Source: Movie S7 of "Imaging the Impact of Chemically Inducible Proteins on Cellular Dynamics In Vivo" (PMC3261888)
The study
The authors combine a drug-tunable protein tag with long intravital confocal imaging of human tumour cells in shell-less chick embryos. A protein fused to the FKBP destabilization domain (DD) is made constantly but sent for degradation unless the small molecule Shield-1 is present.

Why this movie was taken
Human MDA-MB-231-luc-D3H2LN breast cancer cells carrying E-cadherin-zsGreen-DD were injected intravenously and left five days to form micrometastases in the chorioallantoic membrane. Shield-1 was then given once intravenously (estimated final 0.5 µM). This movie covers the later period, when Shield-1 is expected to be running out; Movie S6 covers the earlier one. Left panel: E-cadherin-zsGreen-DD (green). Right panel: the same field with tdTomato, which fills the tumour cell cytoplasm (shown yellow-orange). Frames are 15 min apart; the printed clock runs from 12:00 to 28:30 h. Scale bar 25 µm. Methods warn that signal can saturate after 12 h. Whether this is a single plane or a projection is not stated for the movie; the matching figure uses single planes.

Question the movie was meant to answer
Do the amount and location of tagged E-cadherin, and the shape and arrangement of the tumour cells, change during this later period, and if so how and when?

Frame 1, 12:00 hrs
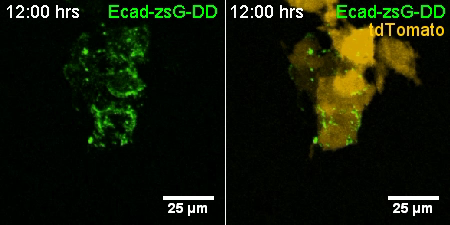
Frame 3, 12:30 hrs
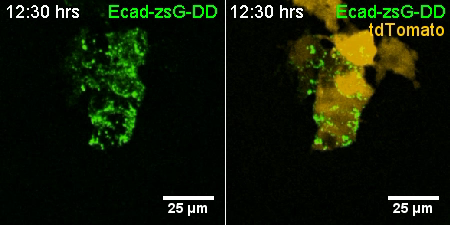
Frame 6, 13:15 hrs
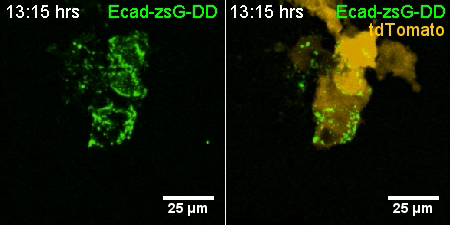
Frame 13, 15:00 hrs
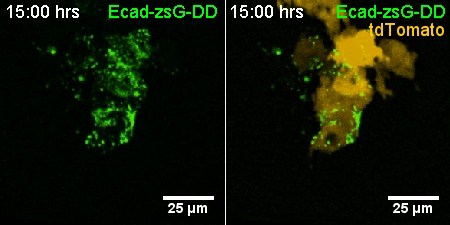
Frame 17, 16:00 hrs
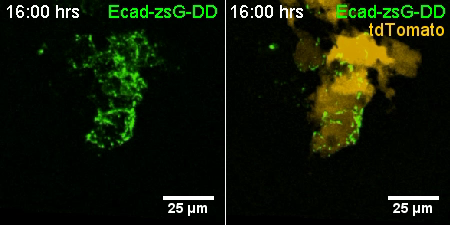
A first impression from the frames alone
A natural mosaic: low-receptor cells spread and protrude while high-receptor cells in the same field stay compact. Seen: the flank cell has tdTomato but little receptor throughout, and repeatedly extends and withdraws processes (12:45-13:15, 13:45-16:15, 17:30-18:45, 19:45, 22:00-24:00). The late sheet is also receptor-poor, spread and pronged. The beaded lowest cell and the upper bodies are rounder. Established: E-cadherin can favour compaction. Inference: per-cell receptor level, at the same drug exposure and time, may predict shape better than the falling drug does. Cells with low receptor from the first frame cannot be read as Shield-1 loss.

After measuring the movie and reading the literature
One E-cadherin-negative cell keeps sending out processes
In one small tumour colony, one cell that never shows the added adhesion protein keeps pushing out and withdrawing processes, as the authors already pointed out, but a protein-rich neighbour does so too, and the movie does not show that the amount of protein in a cell predicts its shape.

The test the claim needs most, many cells in 3D with an adhesion-dead control, cannot be run on this movie, and the comparison that could be run came out mostly against the wider claim.

One thing is solid. A single tdTomato-filled cell on the right flank shows green no higher than near-background in 48 of 48 frames of Movie S6 and 67 of 67 of Movie S7, while the outlined lowest cell is brighter in every frame. It was negative when the drug effect was at its height, so its shape owes nothing to Shield-1 running out. It repeatedly sends out and withdraws processes (8 measured peaks).

The contrast with compact high-receptor cells is not solid. The lowest cell also made 10 such peaks; the flank led in thin-process fraction in only 29 of 48 and 35 of 52 frames. During its first 6.5 h in S6 the lowest cell was as pronged as the flank (0.146 against 0.128), then lost its prongs as its receptor rose (0.047), and had them again at 20-24.75 h (0.111). One cell region thus changes with time about as much as the two differ. Both lie at a free edge, which may itself favour processes. In S7 receptor and processes show no negative relation inside cells.

The late lacy sheet is dimmer in receptor than its round neighbour in 8 of 8 late frames, but not negative. It enters at one cut: the right panel jumps between frames 52 and 53, all three measured regions lose tdTomato together, and the left panel jumps two frames earlier. View, depth or acquisition seems to have changed. The published 28 h plane also shows the sheet, so it is a real cell, but its receptor history is unknown; it supports neither a mosaic nor reversion. The left panel from frame 3 and the right from frame 39 show each image twice.

No independent repeat was found: S4 is confounded by thickness, S5 has almost no receptor, S2 gives too few isolated cells.

The source paper already reports the core: a cell in the same field that does not express the chimera, stays highly invasive and never shows signal (Fig 7). That E-cadherin makes these cells cluster is older. Nothing biological is left as new. The useful residue is a caution: the final spread shapes should not be read as a tracked change of the same cells.

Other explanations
1. The sheet is a receptor-poor spreading cell unrelated to Shield-1 loss (about 25%). For: low green in 8 of 8 late frames; lacy form also in the single-plane Fig 7D 28 h panel. Against: no earlier history.
2. The sheet is an expressing cell that lost receptor as the drug ran out, the authors' reading (about 35%). For: Fig 7E falls from about 4000 to 1300 by 24 h. Against: no tracked link to an outlined cell. Origin otherwise undecidable (about 40%).
3. Separate question, why it appears when it does: the imaged view, depth or acquisition changed (about 80%). For: one-step tdTomato drop in all 3 regions measured and panels switching at different frames. Against: it goes on changing shape afterwards, so it is a real cell.
4. The flank cell protrudes because it lies at a free edge, whatever its receptor level (about 40% as a contributor). For: the lowest, receptor-rich cell also has a free edge and also protrudes. Against: the peripheral dim left cell is round from 16 h to 24 h (0.04-0.06), though dim tdTomato could hide processes.
5. The flank cell carries receptor at another depth (about 5%). Legends call S6 and S7 maximum projections, while Fig 7C, D are single planes; neither shows signal.

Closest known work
PMC3261888 (source, opened): nearest; same cell and same contrast in words; only per-cell numbers and the movie faults are extra here. PMC2656544 (passages opened): stable E-cadherin in MDA-MB-231 gives epithelium-like clusters while control clones stay fibroblastic, with incomplete reversal; compares cultures, not cells in one field. PMC2907333 (passages opened): E-cadherin in MDA-MB-231 gives cobblestone or clustered cells; heterogeneous E-cadherin in metastases; no live mosaic. PMC7140612 and PMC5190029 (abstracts seen only): mesenchymal leader cells in mixed 3D cultures; E-cadherin re-expression in metastases in vivo; different questions. Left as new: nothing biological.

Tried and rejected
Tests that came out against the claim: peak counts and frame-by-frame order of thin fraction, flank against lowest cell. Tests that could not decide: S2 isolated cells, n 2-5 per frame (drug at 17:45 rho +0.6, p 0.28; vehicle -0.8, p 0.10); S4 green near thin regions, confounded by thickness. Within-cell correlations: lowest S6 -0.74, dim left S6 +0.62 (rejected as dim mask breaking up), flank S6 +0.27 (p 0.06), all flat or wrong-signed in S7. Whole-panel green in S7 stays about 450k-595k while Fig 7E falls about threefold, and the lowest cell steps from 86 to 46 between S6 and S7, so display scaling differs and absolute levels were compared only inside one movie. Flank green rises slightly after the cut (7.4 to 9.5), probably focus or blur, still near background. Panel lag by cross-correlation: mostly +1 frame in frames 17-37, unreliable late. Cannot be run here: 3D segmentation across colonies and adhesion-dead controls.

